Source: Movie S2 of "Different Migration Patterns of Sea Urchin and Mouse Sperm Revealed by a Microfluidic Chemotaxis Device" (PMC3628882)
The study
The authors load sperm of sea urchin (Arbacia punctulata) or mouse into the center channel of a three-channel agarose device, flow solutions through the two side channels so that chemicals diffuse across the center channel, and track sperm heads to measure speed and direction of swimming.

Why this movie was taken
It is the mouse sperm recording without progesterone, the putative attractant. Ejaculated sperm from CD-1 mice were flushed from the uterus of mated females, incubated 2 h in capacitation medium and loaded at 10 million per ml. For controls, the methods describe medium with 0.8% DMSO (the solvent) in both side channels, at 37°C. Single brightfield panel, no fluorescent marker; sperm have a head and a beating flagellum. The field is 400 by 200 µm, within a channel 400 µm wide and 167 µm deep, imaged near mid-depth. The movie plays in real time at 25 frames per second, for about 19 s. No clock or scale bar is visible in the frames supplied.

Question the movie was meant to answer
How do mouse sperm look and swim, and how are they distributed in the channel, when no progesterone is supplied?

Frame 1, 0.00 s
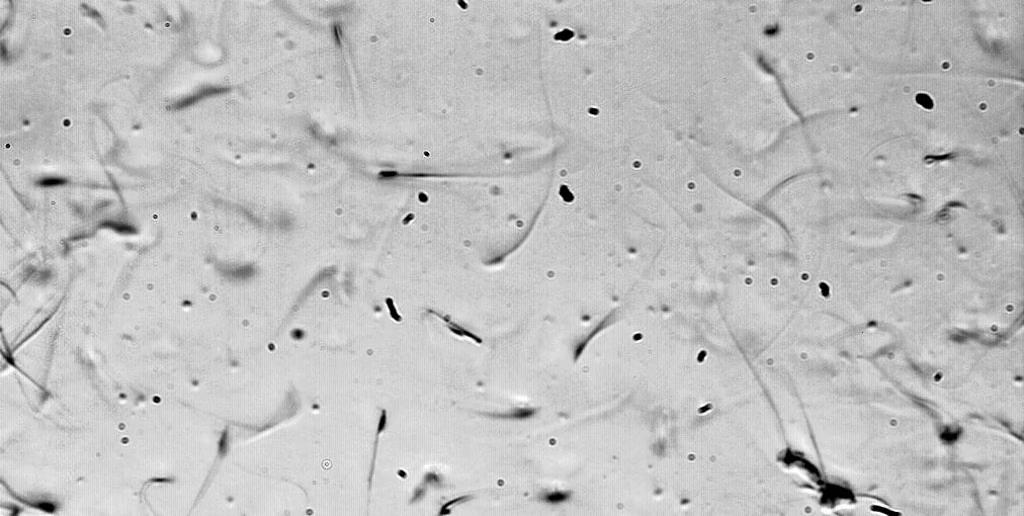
Each mouse sperm is a hook-shaped head driven by a flagellum roughly 120 µm long, in which ATP-powered dyneins slide microtubule doublets to bend the tail. In earlier work, capacitation (bicarbonate-driven cAMP/PKA signalling and cholesterol loss) made sperm competent to fertilise, and Ca2+ entry through flagellar CatSper channels drove the deep, asymmetric beating called hyperactivation. Progesterone strongly opens CatSper in human sperm, but mouse CatSper responds weakly if at all, so whether it guides mouse sperm is a real question. This recording, made without progesterone, supplies the baseline: intrinsic swimming and distribution.

After 2 h in capacitation medium, the sperm lie throughout the field with no common heading. Heads point in many directions, and blurred as well as sharp cells show that they occupy different depths. Some flagella are nearly straight while others form broad arcs, as expected of tails caught at different beat phases, though one frame cannot separate beating from immotile cells or identify hyperactivation. Two long tails converge on a dark clump, where their heads are probably stuck together or to debris, and several tails cross in a tangle at one side of the field. Such tethered cells could beat without advancing, so they must be distinguished from free swimmers.

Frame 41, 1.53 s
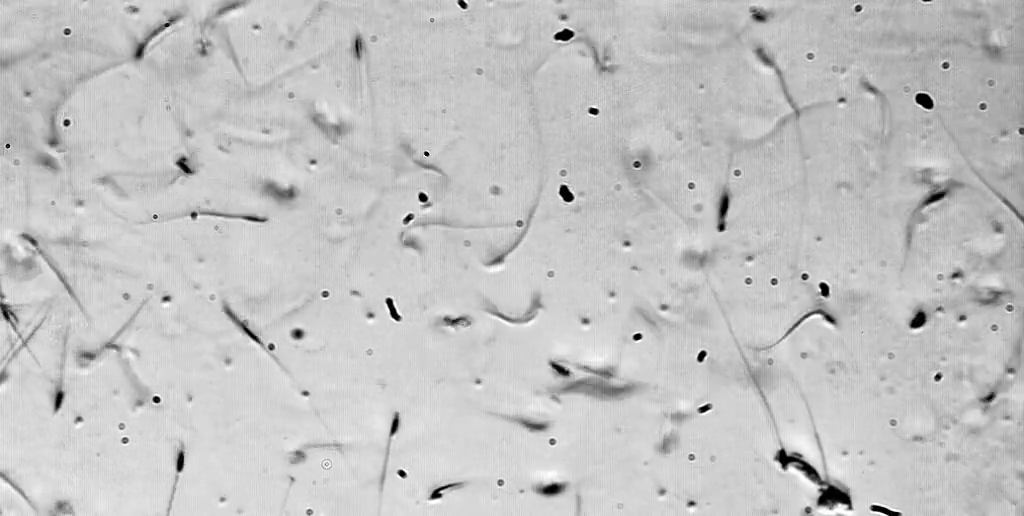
The suspension separates into moving sperm and cells held in place. Most free swimmers have changed position or depth within 1.5 s, with no shared direction, so self-propulsion rather than flow explains the reshuffling. Near mid-field, what appears to be one sperm bends its flagellum into a hook, then extends it while advancing at very roughly 100 µm/s. Waves of dynein-driven doublet sliding probably produce that shape change. Bends this deep suit hyperactivation, but a few snapshots cannot establish an asymmetric beat.

By contrast, the sperm with the long arc-shaped tail keeps the same curve throughout, and the two tails at the clump scarcely change. They are probably dead or quiescent, perhaps stuck to the agarose, so the clumped pair shows little of the in-place beating I raised earlier. Another sperm, low in the field, shifts only about 20 µm, by weak swimming or drift. Without progesterone, then, motility is vigorous but mixed, and averaging in the stationary cells would underestimate the speed of free swimmers.

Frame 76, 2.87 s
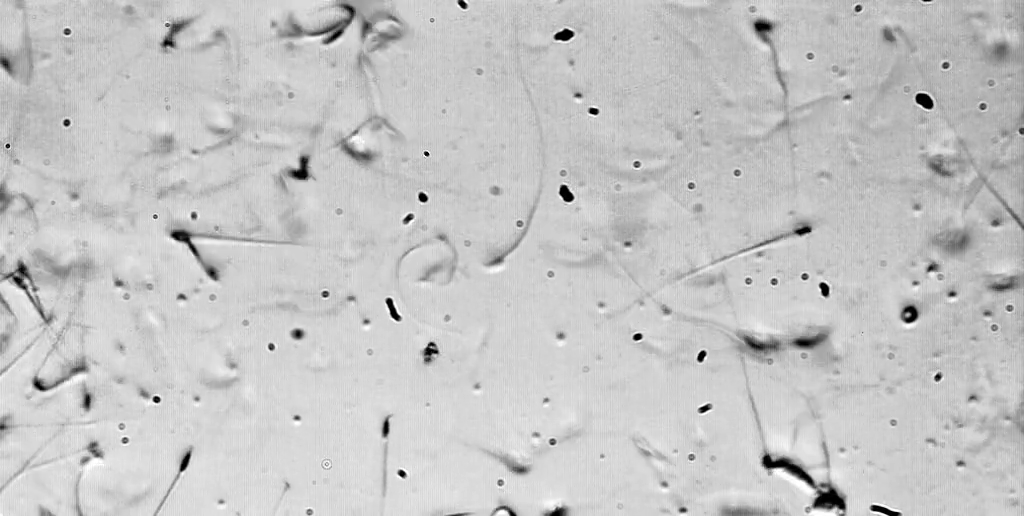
Free sperm keep propelling themselves independently. One, followed tentatively, advances about 100 µm in 1.3 s from mid-field, averaging roughly 80 µm/s and apparently slowing. Its flagellum passes through hooked, wavy and nearly straight shapes, as expected if zones of dynein-driven sliding travel along the axoneme. Deep bending therefore need not prevent progress.

On the tangle's side of mid-field, two swimmers cross without visibly stopping each other. Together they look like one cell folded into a sharp V at 2.87 s, but at 2.75 s they are plainly separate: one is straight and heads toward the tangle edge, the other curves across its path. A fold seen in a single frame can therefore be an overlap, and only shapes followed through neighbouring frames report real bending.

At the crowded edge, the tangled sperm change shape without dispersing, so some do beat while restrained. The clump stays still until another sperm's head comes close, then shifts several micrometres; a push is plausible. The arc-tailed sperm remains rigid. Without progesterone, vigorous beating appears, but no common heading.

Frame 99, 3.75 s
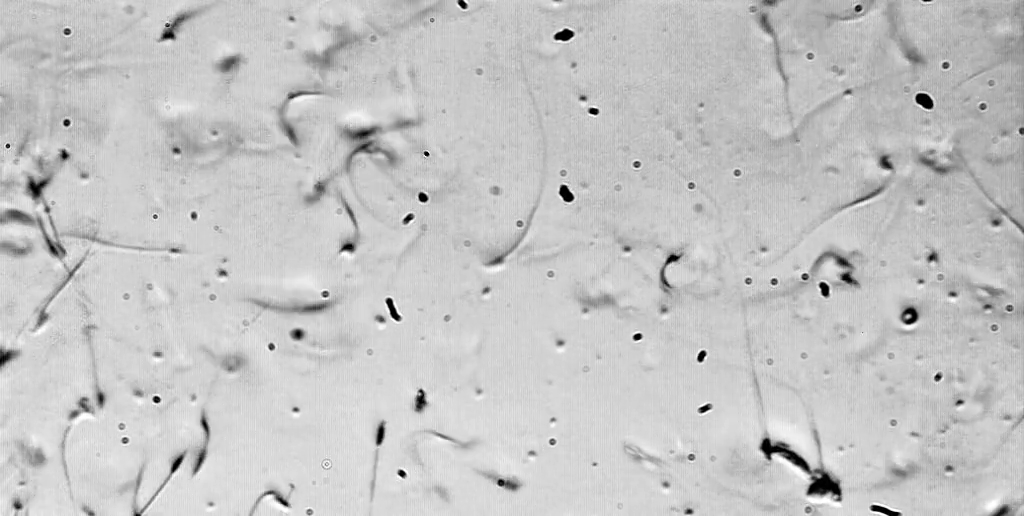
The two crossing sperm part within a frame or two and go on in different directions, as independent swimmers would. The one heading for the tangle bends to alternate sides as it goes: its front hooks one way by 3.06 s, the other way at 3.33 s and back to the first side at 3.59 s, with nearly straight phases between. Dynein sliding probably switches sides of the axoneme, though rolling could also reverse the apparent direction. Such deep bending suits hyperactivation. Even so, this cell covers about 43 µm between 2.91 and 3.56 s, roughly 65 µm/s, because it re-extends between hooks. Its head reaches the tangled sperm and by 3.75 s can no longer be told apart from theirs.

Elsewhere, several sperm curl and cross without a common heading. Their brief crowding need not mean attraction. A loose particle jumps about 20 µm and then stops, and the clump shifts about 5 µm, while other debris stays put. Local pushing by swimmers is therefore likelier than bulk flow. The arc-tailed sperm remains rigid.

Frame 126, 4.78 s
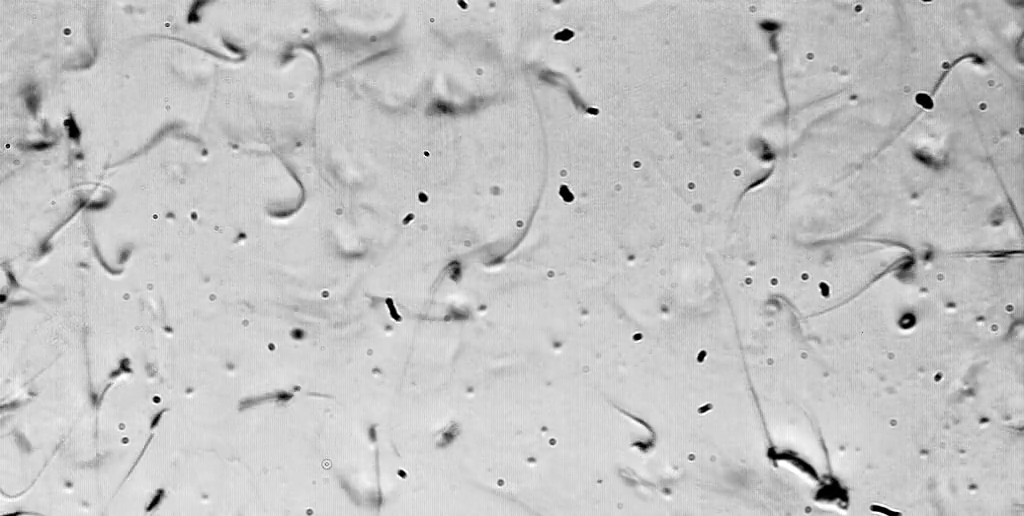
Deep flagellar bending is now widespread, and it often turns sperm more than it advances them, as hyperactivation would. One sperm, followed tentatively on the clump's side of the field, curls, straightens, loops and arcs again and again, yet nets only about 25 µm in 1.03 s. From 4.43 s a second flagellum lies alongside it with the two heads nearly touching, so the hairpin outline at the end belongs to two cells.

At the crowded edge, active sperm form loops and hooks between 4.09 and 4.78 s while one straight-tailed sperm never bends. That cell is nevertheless carried about 24 µm along the edge, and unbending neighbours move about 18 µm the same way. The tangle is therefore probably a mix of beating sperm and inert cells that they drag or stir along together.

The arc-tailed sperm does not move even as others pass close to its head, suggesting firm adhesion, though they may be at different depths. The clump shifts only about 3 µm. With no progesterone supplied, sperm still show no common heading, and strong bending clearly does not require it.

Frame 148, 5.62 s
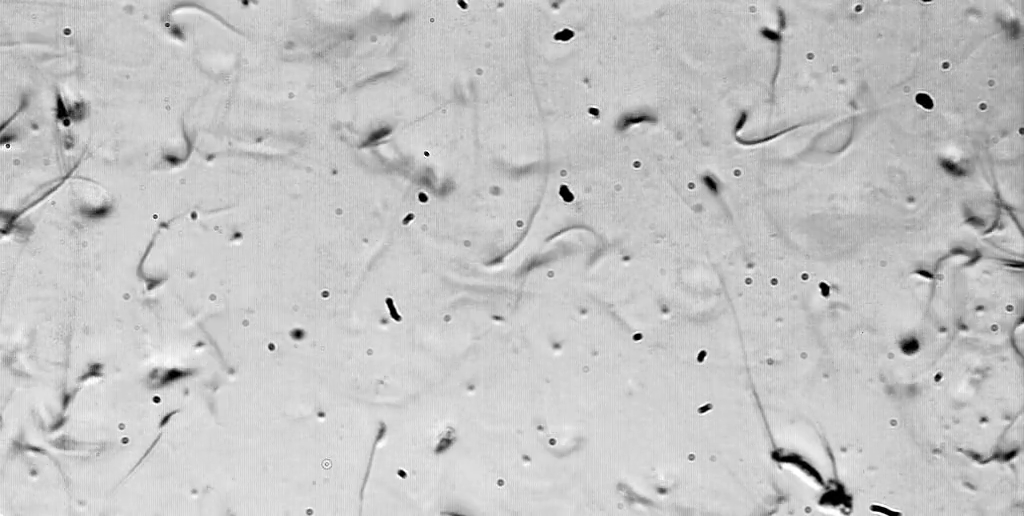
Free sperm alternate the side to which they bend, which is how strong flagellar beating redirects the head while still producing some progress. Beside the edge tangle, one tentatively followed sperm hooks its front end one way at 4.93 s and the other way by 5.05 s, then reverses again by 5.20 s, netting about 35 µm in 0.7 s (roughly 50 µm/s). Dynein activity probably switches between sides of the axoneme, though cell rolling could contribute.

In the tangle, a looped tail narrows and then widens while its head stays within about 10 µm. It does so gradually, over a few tenths of a second, whereas free sperm change shape from one frame to the next, so a coiled, inert flagellum tilting in place is likelier than beating. The straight, unbent sperm crossing it slides about 15 µm and is probably still being carried by its neighbours.

At the opposite edge, a flagellum arches over a round particle that had been still, and by 5.62 s the particle has jumped about 10 µm. Most other debris stays put, supporting local pushing over bulk flow. The arc-tailed sperm remains rigid, and no shared heading emerges.

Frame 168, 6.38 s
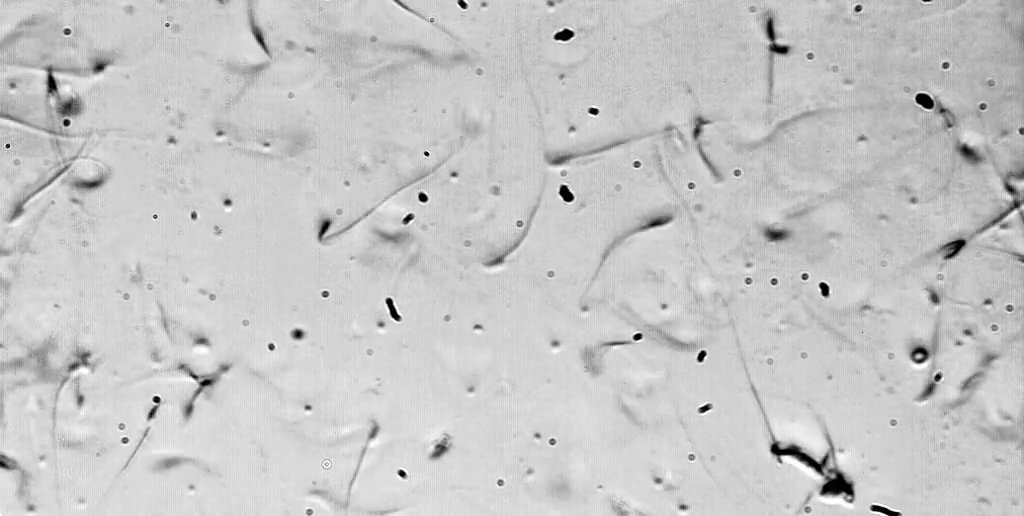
Free sperm beat by hooking and straightening in quick alternation, and their progress adds up over these cycles. At the edge opposite the tangle, one tentatively followed sperm hangs in a hook between 6.00 and 6.12 s, its head moving only about 6 µm. It straightens at 6.15 s, hooks again by 6.19 s and straightens again at 6.27 s, about 0.11 s after the first time, covering roughly 30 µm from 6.12 to 6.38 s, near 100 µm/s. Its hooks all open to the same side. Such one-sided bending is what the asymmetric beat of hyperactivation would give, though two cycles of one cell cannot establish it. Near mid-field, a nearly straight sperm advances about 16 µm in 0.11 s, although so short a step may include head swing.

In the tangle, the looped tail stays curled throughout while the whole cell shifts about 10 µm, as expected of a coiled, inert flagellum carried by its neighbours.

After a flagellum lies across it, the round particle shifts about 5 µm and becomes ring-like, so it probably also changed depth. Nearby debris stays put, again favouring local pushing. The arc-tailed sperm remains rigid, and headings remain mixed.

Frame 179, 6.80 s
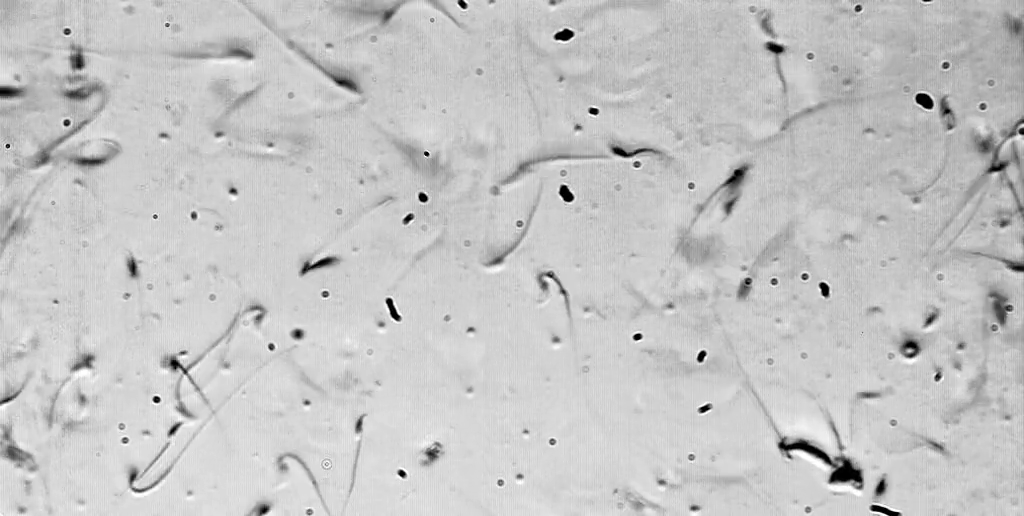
Free sperm still reverse their bends within about a tenth of a second and steer by swinging the head as the flagellum unfolds. Beside the round particle, one tentatively followed sperm hooks at 6.54 s, and its head swings about 24 µm as it unbends by 6.58 s. It seems to hook to the other side by 6.65 s, yet nets only about 20 µm between 6.46 and 6.73 s, roughly 70 µm/s. Most of that swing is therefore not forward progress. Dynein-driven sliding probably alternates between sides of the axoneme, though rolling could contribute.

The particle shifts about 4 µm while this tail lies against it, then stays put, and the clump rocks several micrometres.

In the tangle, the looped and straight sperm barely move until about 6.65 s, then shift roughly 8 and 25 µm by 6.80 s. The loop stays curled, consistent with being carried, but the straight sperm is now too overlapped to confirm that it is inert. The arc-tailed sperm remains rigid, and headings remain mixed.

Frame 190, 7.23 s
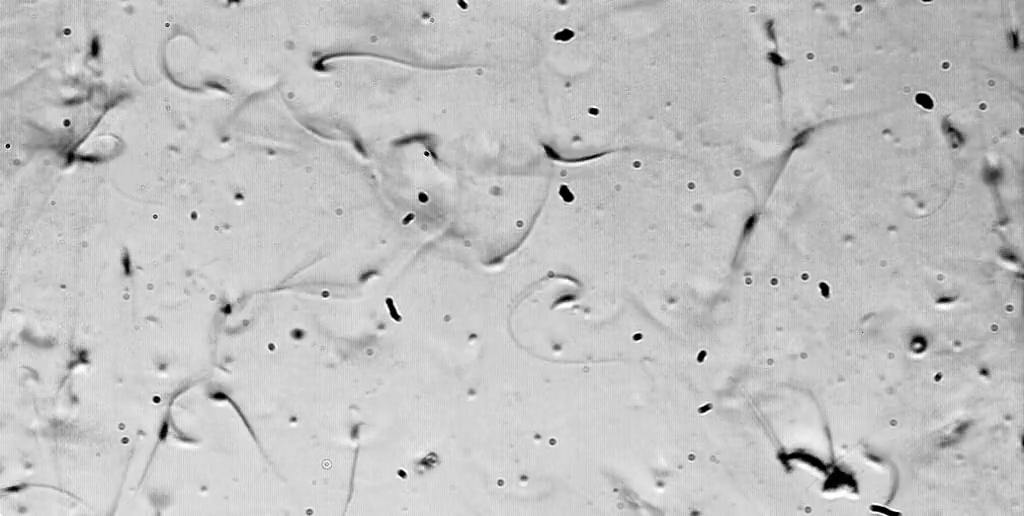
Deep curling can swing a sperm's head back along its own flagellum within a few tenths of a second. One, followed tentatively from 6.96 s, approaches the head of the arc-tailed sperm, hooks its front end there by 7.15 s, and by 7.23 s appears curled back on itself about 30 µm away. Strong dynein-driven sliding near the front of the flagellum probably moves the head, as in hyperactivation, although contact could also have turned it. Its tail still points the old way, so this is a coil and not yet a change of course. The arc-tailed head does not move even though both cells look fairly sharp there, which strengthens the case for firm adhesion.

Farther toward the clump's side, another sperm is nearly straight at 7.03 s, hooked at 7.07 s and apparently U-shaped by 7.15 s, when a second swimmer lies across it and supplies much of the lower arm. By contrast, a mid-field swimmer that straightens after 6.88 s covers about 22 µm by 7.07 s, near 115 µm/s including head swing.

A sperm approaching the round particle blurs and disappears by 7.23 s, probably by changing depth, so some tracks end without the cell stopping. The tangled loop stays curled, and headings remain mixed without progesterone.

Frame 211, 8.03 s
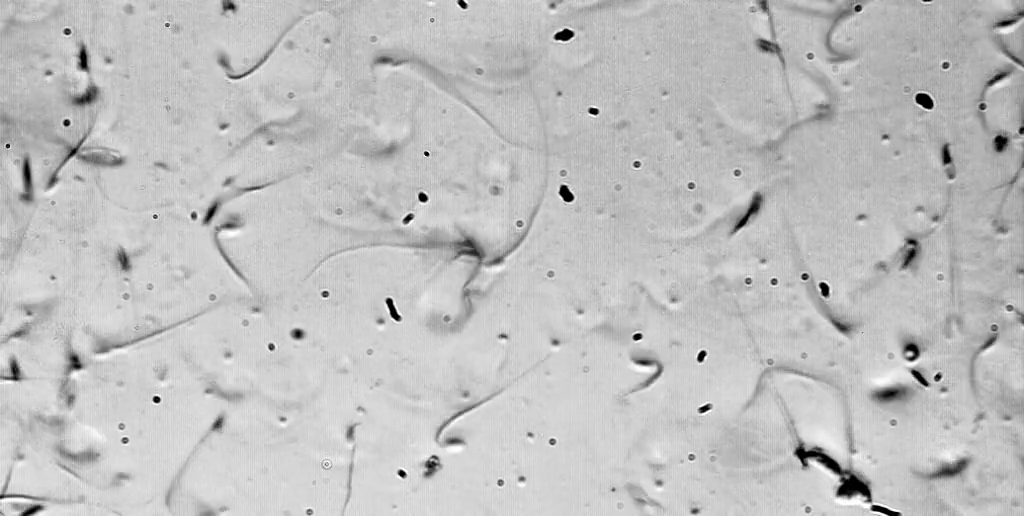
Crowding now interrupts swimming, and a sperm can keep bending after its head stalls. The coiled sperm near the arc-tailed cell uncoils by 7.34 s with its head aimed at that cell once more, hooks again from 7.45 s and moves off by 7.65 s, so its curl had not turned it round. A tentatively followed cell then reaches the same head from the other side by 7.65 s. Its head stays within roughly 6 µm until 7.88 s while its flagellum changes from straight to arched, so dyneins probably still drive bending against an obstruction or brief adhesion. Another swimmer arrives and the two overlap by 8.03 s. The arc-tailed head does not yield. With headings elsewhere mixed, this looks like chance collision, not attraction.

A free sperm crosses the clump, unhooks and leaves at about 70 µm/s. The tall arch over the clump at 8.03 s is probably its trailing flagellum; until then the clump's own fainter tails keep shallow curves. The tangled loop narrows by 7.49 s, probably tilting edge-on while still coiled.

A rod-shaped particle travels about 30 µm, mostly as swimmers pass, while the round particle shifts only about 4 µm, favouring local stirring. Motionless specks are weak evidence against flow, because some may lie on the optics or chamber surfaces.

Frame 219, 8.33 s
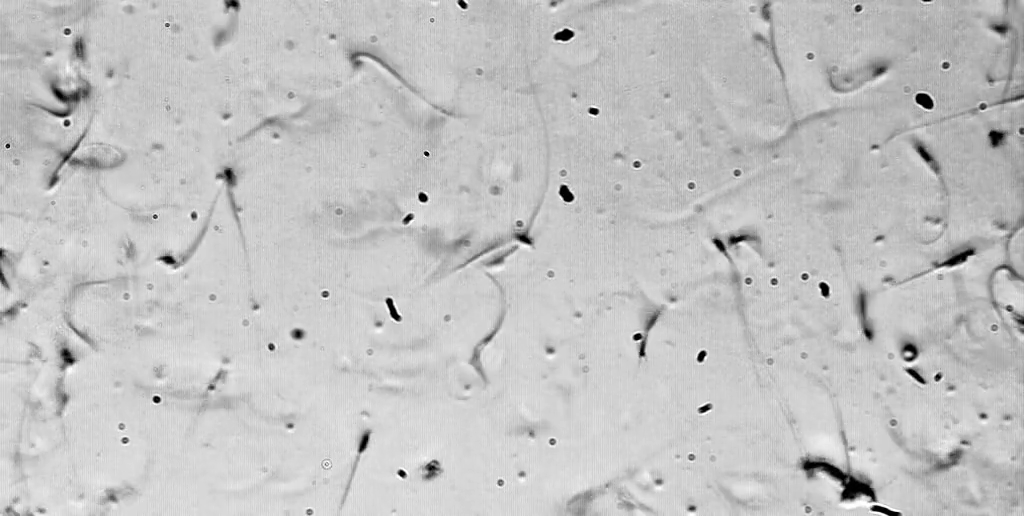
Collisions at the arc-tailed sperm now resolve in different ways, which supports chance encounter over attraction. One tentatively followed swimmer turns away and leaves, its head moving about 30 µm in 0.3 s. The other stalls beside the arc-tailed head from 8.14 to 8.22 s, then seems to slip across it by 8.33 s. The visible rear of the arc keeps its curve, although overlap now hides its head.

Elsewhere, dynein-driven bending redirects free cells faster than it moves them. Beside the round particle, one sperm is tightly hooked just behind its head at 8.22 s and straight by 8.33 s, yet its front swings only about 10 µm. Another straightens between hooked shapes and nets only about 13 µm in 0.3 s.

At the clump, the tall arch flattens at 8.07 s and slides off with its swimmer by 8.14 s. The clump's own two tails are then visible again, faint and still shallowly curved through 8.33 s, so neither shows beating of its own. The tangled loop stays narrow, and headings remain mixed.

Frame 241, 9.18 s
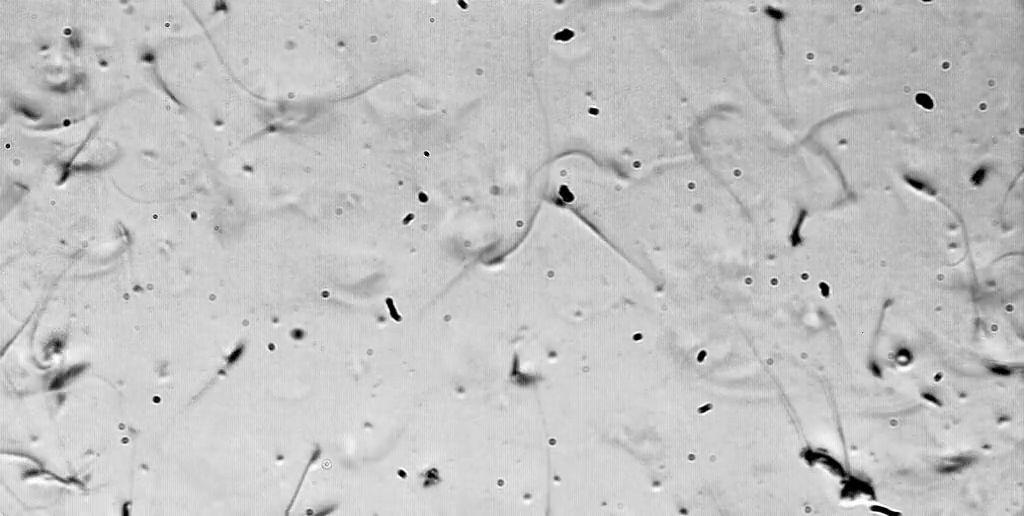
Not every displacement here comes from a sperm's own beating. Two sperm low in the field keep nearly straight tails yet move in different directions between 8.33 and 9.18 s. One shifts about 12 µm roughly head-first, the other about 19 µm largely sideways to its own axis. Sideways transport suits an inert cell stirred by neighbours, and the differing directions argue against one uniform current.

Toward the edge opposite the tangle, another sperm moves about 10 µm by 8.49 s, as a swimmer crosses its tail. Its head then stays within about 5 µm while its flagellum holds a gentle curve, so it is probably quiescent or paused.

By contrast, a tentatively followed mid-field swimmer, largely straightened by 8.60 s, covers about 40 µm by 9.02 s, near 100 µm/s. Another unbends after 8.91 s and reaches the round particle, which shifts about 3 µm as the nearby rod turns.

The arc-tailed head is visible again by 8.49 s and then stays put, so the crossing probably did not dislodge it. Headings remain mixed without progesterone.

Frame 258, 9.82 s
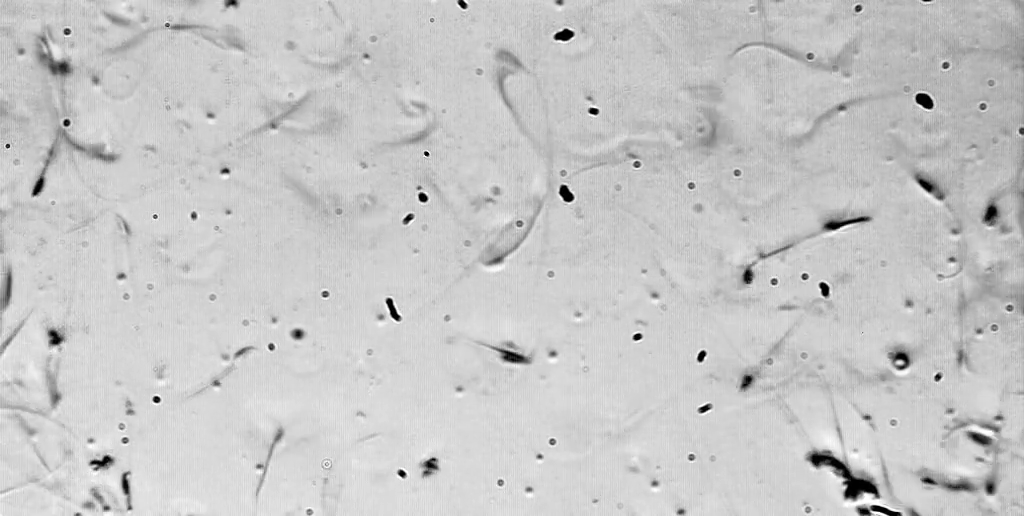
Deep bending produces very different progress in different sperm. Low in mid-field, one tentatively followed cell hooks, straightens by 9.48 s, hooks again and curls into a near-circle by 9.71 s, yet finishes roughly 6 µm from where it started. Two others advance at about 90 µm/s: one hooks repeatedly while swimming away from the arc-tailed sperm, and one travels from the round particle to the clump. Dynein-driven bends probably cancel out when the front of the cell swings about one spot, and add up when the flagellum re-extends along the path, though swimming in depth is hidden here.

One low, straight-tailed sperm stays put until 9.71 s, then shifts about 10 µm sideways within 0.11 s, with another sperm nearby. That abrupt step suits a push on an inert cell better than steady flow.

In the tangle, the loop becomes a single curve by 9.82 s, so it either opened or tilted. The arc-tailed sperm remains rigid, and headings remain mixed.

